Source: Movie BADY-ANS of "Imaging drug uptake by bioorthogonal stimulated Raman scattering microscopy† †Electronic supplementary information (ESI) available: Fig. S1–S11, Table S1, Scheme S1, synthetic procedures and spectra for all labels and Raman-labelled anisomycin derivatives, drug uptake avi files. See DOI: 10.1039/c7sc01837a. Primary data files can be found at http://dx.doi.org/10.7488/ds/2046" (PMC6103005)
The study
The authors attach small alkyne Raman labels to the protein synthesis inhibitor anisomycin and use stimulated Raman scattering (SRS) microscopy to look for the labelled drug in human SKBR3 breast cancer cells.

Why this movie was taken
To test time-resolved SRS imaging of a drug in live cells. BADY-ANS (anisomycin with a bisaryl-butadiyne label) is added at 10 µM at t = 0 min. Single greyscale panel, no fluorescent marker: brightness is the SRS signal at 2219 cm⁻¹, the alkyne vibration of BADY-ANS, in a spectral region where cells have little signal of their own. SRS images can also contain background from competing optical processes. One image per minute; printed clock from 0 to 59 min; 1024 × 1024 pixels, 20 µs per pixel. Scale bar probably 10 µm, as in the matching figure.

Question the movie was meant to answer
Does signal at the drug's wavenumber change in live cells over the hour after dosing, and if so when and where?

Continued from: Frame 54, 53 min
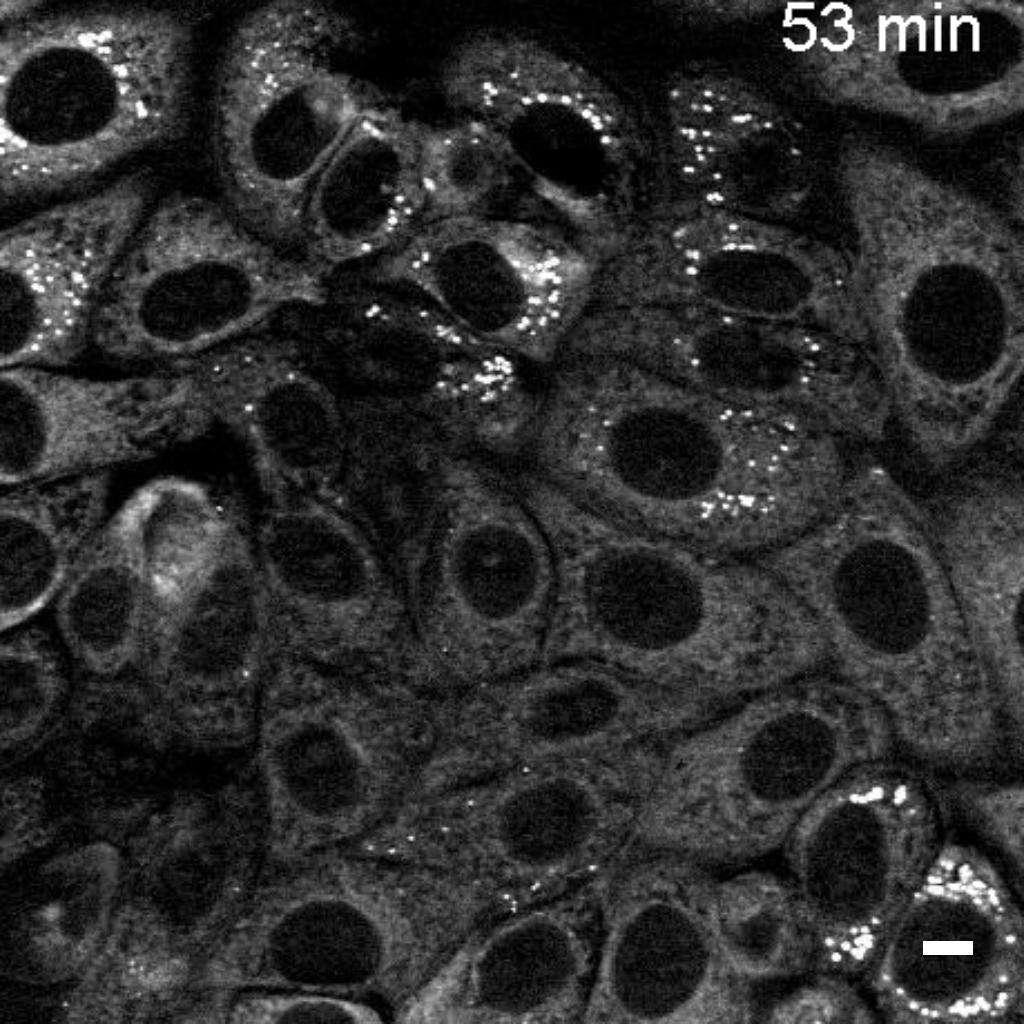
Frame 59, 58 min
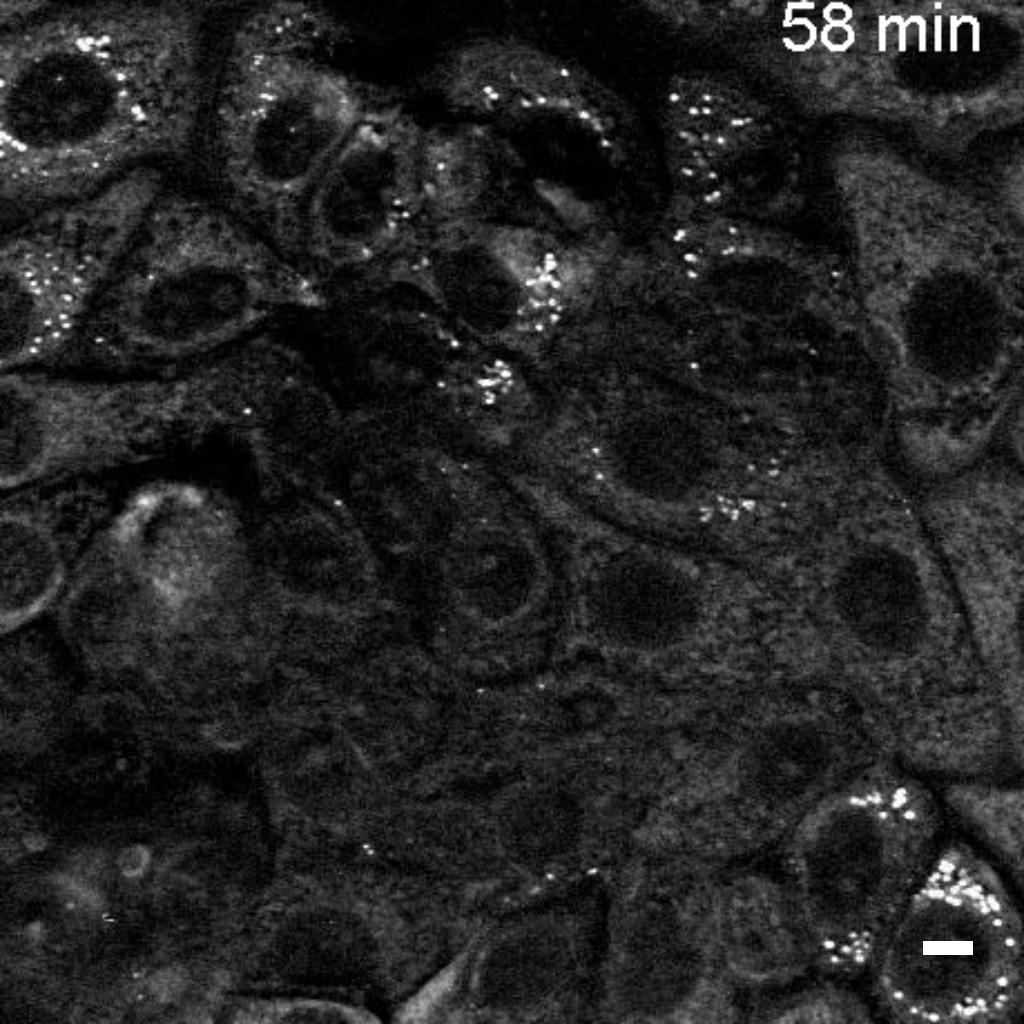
The cells are probably still holding most of their BADY-ANS, although cytoplasmic signal falls by about a third across nearly the whole sheet. The fall is steady from about 54 min and deepest in the band that dimmed earlier.

Efflux alone should leave nuclei and granules where they were, only fainter. Instead, nuclear interiors brighten by about a third as the cytoplasm around them dims, which drug loss cannot easily do but out-of-plane cytoplasm above or below a nucleus can. A small oval nucleus below centre shrinks to a spot within five minutes, neighbouring nuclei blur into their cytoplasm, and many granules fade in the large central cell while the lower-right cell keeps its dense set. At lower left, a ring-shaped vesicle appears at about 55 min and sharpens by 57. Together these point to the optical section leaving mid-nucleus for a level nearer the top or base of the cells, with flatter cells lost first. Some drug loss or stress-driven flattening could be hidden beneath this.

The rise from 12 to about 30 min therefore remains the best evidence of uptake; this late fall cannot be read as drug leaving.

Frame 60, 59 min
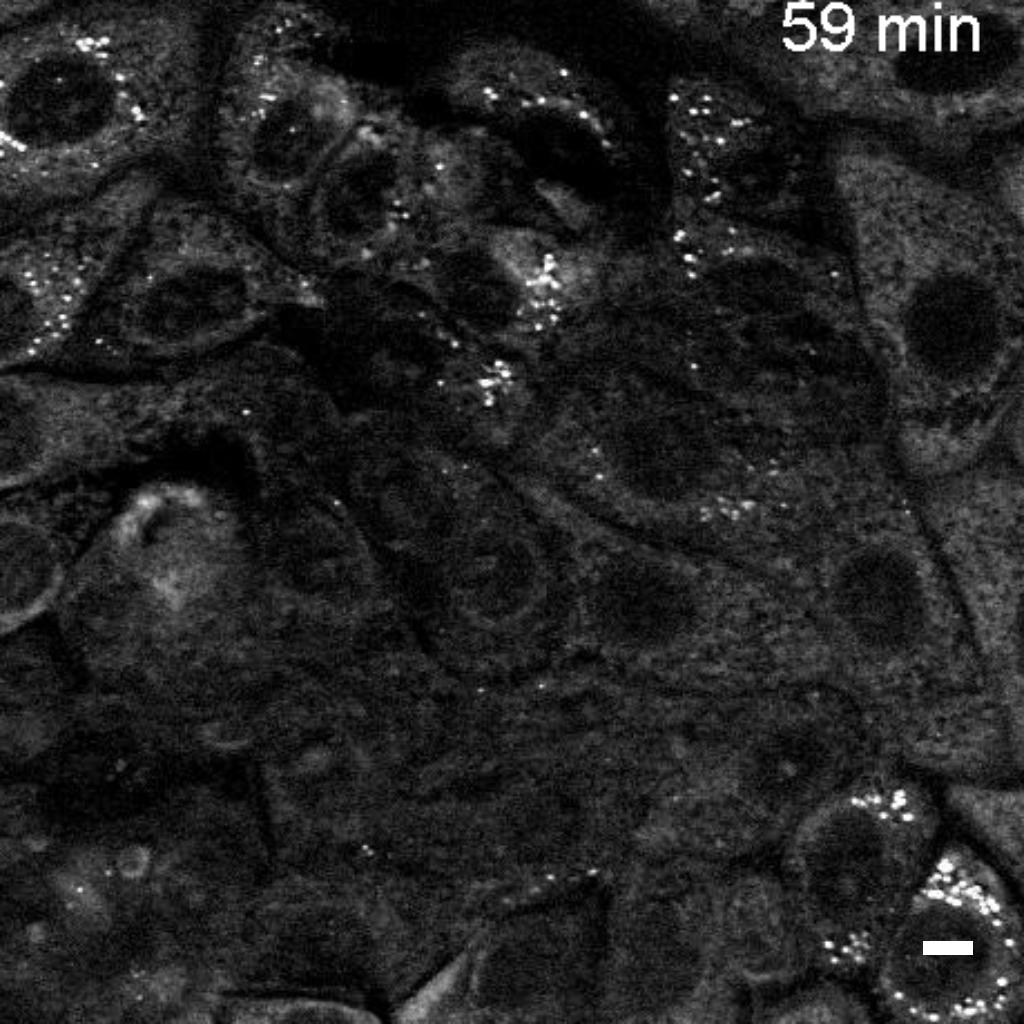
The cells end the hour with what is probably BADY-ANS still held in their cytoplasm, and the last minute adds no new event. Diffuse signal slips slightly further and several nuclear edges soften, including that of the wedge-shaped cell at upper left, while granules beside the same nuclei stay in place. The small oval nucleus below centre is no longer distinguishable and the ring-shaped vesicle at lower left blurs, so the optical section is probably still drifting; slight efflux cannot be excluded.

Cells along the right side still show brighter cytoplasm around dark nuclei, a contrast barely present at dosing. That supports cytoplasmic retention, probably on ER and other membranes, building from about 12 to 30 min. In the paper's control movie with unlabelled anisomycin, signal lies mainly at cell borders, with only faint interiors; no bright cytoplasm builds around dark nuclei across the sheet, which supports an alkyne origin here. The control does show bright granules in at least one cell, so granule signal does not require the label. Whether granules here also hold drug is unresolved; an image of the same cells tuned off the alkyne vibration would help decide. The movie does not show drug bound to ribosomes or protein synthesis stopping.

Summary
Anisomycin stops protein synthesis by binding the large ribosomal subunit, so BADY-ANS must first cross the plasma membrane, probably by diffusion. At 0 min the SKBR3 cells show little signal beyond faint borders and a few bright patches, probably background. Little changes across most of the sheet until about 10-11 min. From 12 to about 17 min cytoplasm, granules and, less strongly, nuclei all brighten. Nuclei and granules then level off, while diffuse cytoplasmic signal nearly doubles again by about 29 min, fitting drug retained on ER and other membranes. Cells almost without granules gain diffuse signal too. Cytoplasmic signal then stays roughly level into the mid-40s.

By 53 min a band from the centre to the lower left has dimmed, and by 59 min most of the sheet has. Nuclei blur and brighten over the same minutes, so the optical section probably left mid-nucleus. Focus change may also have contributed to the rise before about 17 min. The cells' protein synthesis was not measured.

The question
Largely yes. Signal at the drug's wavenumber does change: it is nearly absent at 0 min, modest at 15 and strong by about 30, and remains strong at 37 min. The lasting gain is cytoplasmic, with nuclei about a quarter as bright and gaps between cells dark. Even at 59 min, with focus poor, cells along the right side have brighter cytoplasm than at dosing, which favours a real rise. The paper's control with unlabelled anisomycin supports this: it too starts almost blank, brightens over the first 20 min or so and changes focus, but its signal stays mainly at cell borders, without bright cytoplasm building around dark nuclei across the sheet. The control's display scale is unknown, so amounts cannot be compared. Timing is less secure because focus moved, and the late fall (53-59 min) cannot be read as efflux. Granules remain ambiguous, because the control shows bright granules without the label; off-resonance images of the same cells are needed.

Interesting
1. Neighbouring cells differ greatly in granules, and many keep their pattern from 15 to 53 min. Granule brightness levels off by about 17-19 min, roughly ten minutes before the diffuse pool, although some granules may be saturated. This could reflect different lipid droplet or lysosome content; another hydrophobic butadiyne-tagged molecule gathered in lipid droplets [PMC10952743], and a basic alkyne drug in lysosomes [PMC9428671]. The difference is clear; granule identity and drug content are uncertain. Lipid and LysoTracker stains, with on- and off-resonance SRS in the same cells, would test this.

2. Signal rises only after about 10 min, although simple diffusion should be fastest at first. Slow mixing, a detection threshold or focal drift could explain it, and nuclei brighten in the same minutes, so I have low confidence in a biological delay. Rapid perfusion with focus lock and z-stacks, varying dose, would separate these.

3. A spot inside one central nucleus, probably a nucleolus, emerges between about 15 and 24 min and grows to about three times the brightness of the surrounding nucleus by 45-50 min, while that surrounding signal stays level. Since nucleoli assemble ribosomal subunits, it could hold drug, but dense material coming into the plane is at least as likely, and the control shows similar spots in a few cells. Confidence is low. A nucleolar marker, off-resonance images and excess unlabelled anisomycin as competitor would test it.

